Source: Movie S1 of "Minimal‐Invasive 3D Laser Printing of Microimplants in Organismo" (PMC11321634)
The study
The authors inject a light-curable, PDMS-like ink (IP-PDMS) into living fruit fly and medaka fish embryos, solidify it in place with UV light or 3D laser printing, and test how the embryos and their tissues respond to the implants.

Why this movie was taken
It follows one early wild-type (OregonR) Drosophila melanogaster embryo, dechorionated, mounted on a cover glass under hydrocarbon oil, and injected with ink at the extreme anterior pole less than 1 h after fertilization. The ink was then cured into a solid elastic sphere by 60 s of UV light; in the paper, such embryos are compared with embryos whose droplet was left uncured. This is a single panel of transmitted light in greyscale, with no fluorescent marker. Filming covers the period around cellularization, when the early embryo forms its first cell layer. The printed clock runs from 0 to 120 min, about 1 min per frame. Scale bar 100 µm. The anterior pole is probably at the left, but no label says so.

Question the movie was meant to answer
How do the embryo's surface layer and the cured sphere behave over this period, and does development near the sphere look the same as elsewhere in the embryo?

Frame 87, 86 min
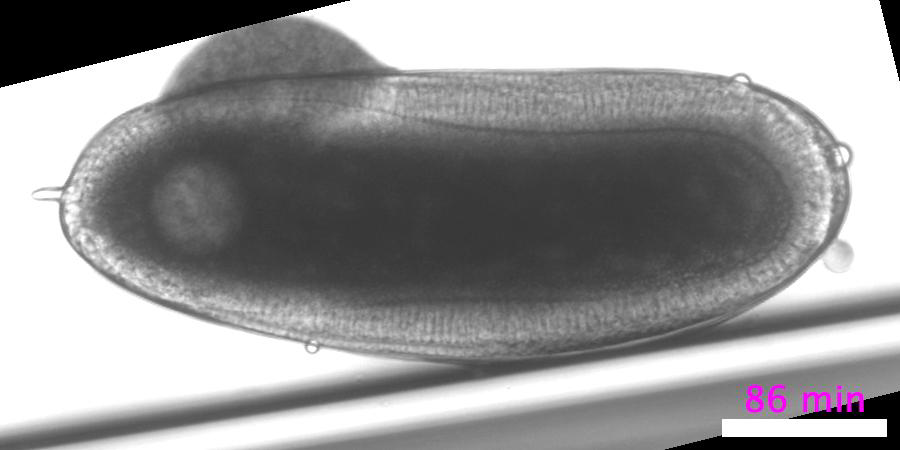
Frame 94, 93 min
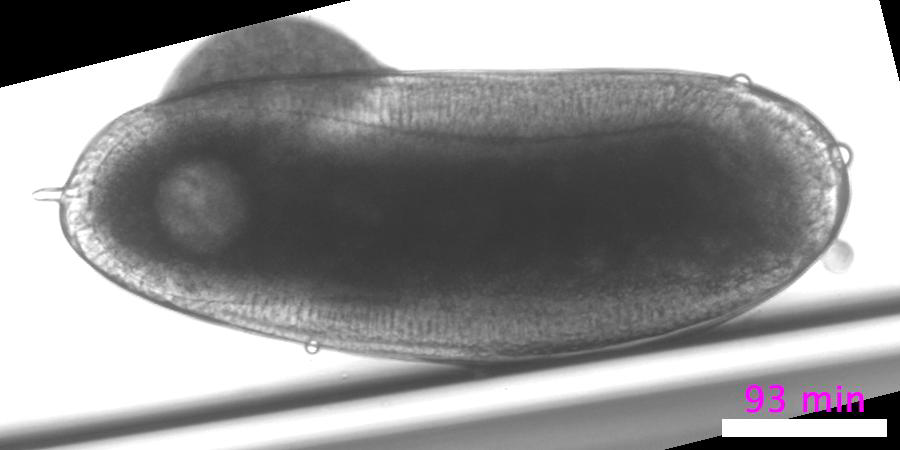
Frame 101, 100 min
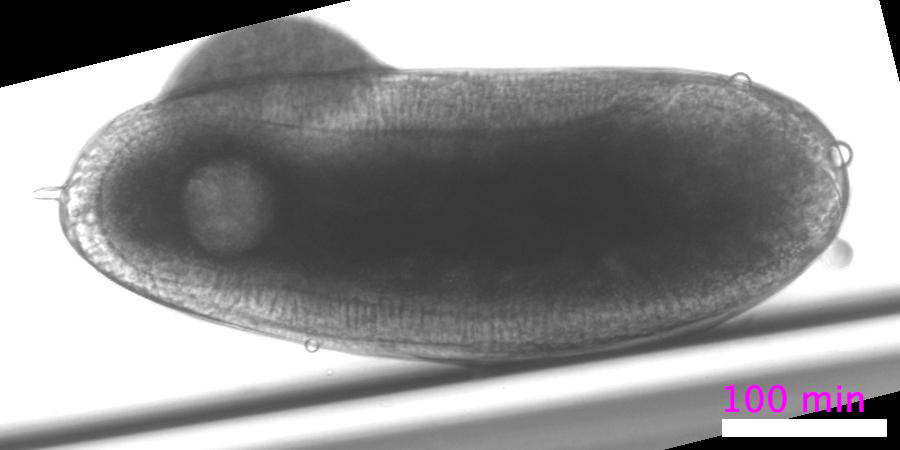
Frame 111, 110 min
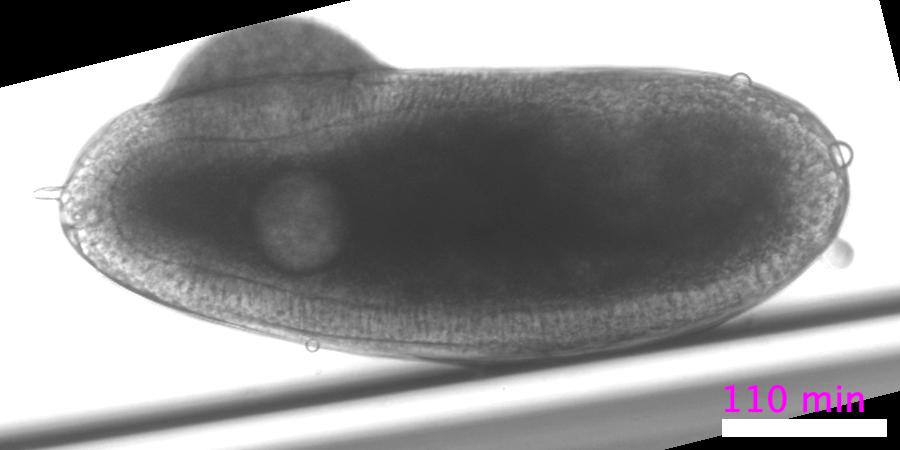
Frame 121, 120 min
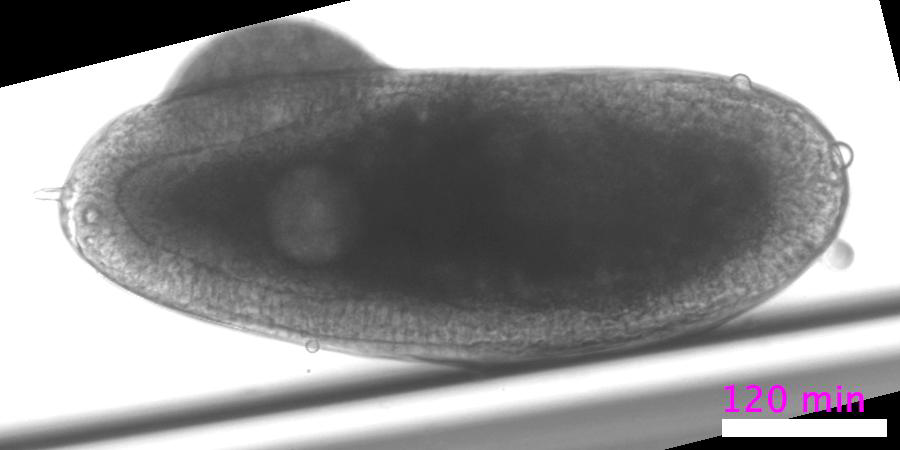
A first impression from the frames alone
No cephalic furrow notch is seen where the extra-division border lies. Seen: the trunk deforms from about 88-93 min and tissue rearranges posteriorly by 110-120 min, yet neither flank shows an infolding near one third of egg length; the anterior basal edge is a smooth line joined to the trunk. Known: a cephalic furrow normally forms at the start of gastrulation at about this position. The arrested anterior wave ended at roughly 30-40% of the length, so the furrow's founder cells may be in or beside tissue 25-30 min behind its neighbours. Inference: late cellularization may delay, weaken or abolish the furrow, leaving head and trunk without this buffer against tissue compression. Focal plane, the external droplet and the end at 120 min are serious limits.

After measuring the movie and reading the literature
Head fold overdue beside a late-developing fly head
In the one fly embryo filmed with a solid bead in its front end, the deep fold that normally separates head from trunk is not seen by the end of the movie although the trunk is well into its later movements; the fold may be late because the head is late, may be missing, or may lie outside this single view.

What cannot be tested comes first: there is one cured embryo, one focal plane, no control movie, no furrow-cell marker, and no image between the movie's end and a still at 204 min. Any cause is therefore inference.

The cephalic furrow is a deep temporary fold between head and trunk. In wild-type flies it forms about 7 min after gastrulation begins, at about 9% germband extension; a published mean depth is 59-72 µm. It sits near 33% of egg length and lasts about 90 min.

Seen: on neither of the two visible flanks of this embryo is there an infolding of that size through frame 121. Trunk tissue turns to forward flow at about frame 82-86, so the furrow was due at about 89-93 and is some 30 min overdue by the trunk's clock. A synthetic pale band was recovered in every insertion at 15 grey levels and the real frames gave 0 of 21 detections, but at 5 grey levels almost all were missed. Stills from the paper suggest a furrow can be seen by this method: the one non-injected control has a pale band in the right place.

The first reader's "no notch" needs one caution. On the upper flank a small dark spot, about 6 µm deep, moves forward with the tissue from 40% to 35% of length in frames 103-114 and fades. Its contrast is hardly stronger than the still droplet edge there before gastrulation, so it may be a stunted furrow, a wrinkle, or droplet edge.

Delay is the leading explanation, at about 42%. The basal front lags more towards the head, and did so before tissue flow began. But the lag at the border is only about 19 min, so by local time a furrow should have started by about frame 110, and nothing deepens in the last 10 min. That weakens pure delay. A furrow outside this plane (28%), true loss (15%) and obstruction by the sphere (10%) remain. Loss normally brings ectopic folds in 22 of 23 mutants; none is clear here. The sphere was still in front of the border when the furrow was due.

The source paper reports the extra division and head-trunk decoupling for this movie, and separately that cured spheres reshape the furrow on contact; it does not say the furrow is late or missing here. The nearest result opened is PMC12527948, with late or absent furrows in mutants. What is new is only the setting, in one embryo.

Verdict: absence in view confirmed for one embryo; whether late, lost or hidden cannot be told.

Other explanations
A. A furrow exists but this plane or light path misses it (about 28%). For: it begins as paired lateral clefts; one transmission plane; leaked droplet and sphere cover 25-40% of length; bands below about 10 grey levels would escape my test. Against: a pale band is visible in the non-injected control still; nothing at 15 grey levels or more in 21 frames.
B. Furrow abolished, through lost founder identity or a mismatched cell layer (about 15%). For: none by 35-39 min after trunk onset; none at 204 min. Against: furrow loss normally gives ectopic folds about 21 min after gastrulation, in 22 of 23 btd or eve homozygotes, and no clear one is seen; late head divisions could postpone these (inference).
C. The sphere hinders folding (about 10%). For: it moves into the border and lies close to the lower basal line at frames 108-112; the paper says cured spheres reshape furrows on contact. Against: when the furrow was due by trunk time (89-93) the sphere was still near 18% of length.
D. Injection, leak or UV slows the furrow generally (about 5%). Against: the paper reports normal furrow dynamics with uncured droplets and normal gross development with UV.
The dent may equally be a compression wrinkle, a stunted furrow, or the droplet's contact edge pulled by tissue.

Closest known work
Nearest: PMC12527948 (opened): normal furrow timing and depth; btd and eve mutants lose it and form ectopic folds; in prd mutants it formed in 7 of 14, and late (18.2 min, 33% extension). Same: a late or missing furrow during germband extension. Differs: genetic, no regional developmental lag.
PMC11321634 (opened): the source, same embryo; decoupling stated, furrow lateness or loss not stated.
PMC12527943 (opened, targeted passages): optogenetic block of the furrow gives head-trunk buckling. Differs: contractility blocked, no lag.
PMC13197460 (opened, targeted passages): warmth, nuclear loss, local division lag and gastrulation defects; no hit for 'cephalic'.
PMC5374399 (opened, targeted passages): uneven nuclear density in maternal-haploid embryos; no furrow analysis found.
Left as new: one embryo in which a head set back by a local extra division gastrulates without a furrow seen on time. My searches were limited to open papers' titles and abstracts.

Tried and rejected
Yolk-band search first lacked a positive control; a synthetic one was added and shows the limit at about 10-15 grey levels. Automatic midgut position: 10% versus 22-43% in two bands, with 22% already before extension; rejected, so germband extension is by eye only. Automatic basal-line trace jumps edges after frame 98; lag re-read by eye from column-time images. My earlier gastrulation start (86-88) was the first interval measured, not the onset; corrected to 82-86. My earlier lag at x=260-300 (15-20 min) compared unequal depths; replaced. First view cropped off the upper surface and missed the dent. Dent as a fixed shadow: unlikely because it moves, but its contrast barely exceeds the still droplet edge. Splices: none. Fig S3 could not be opened.

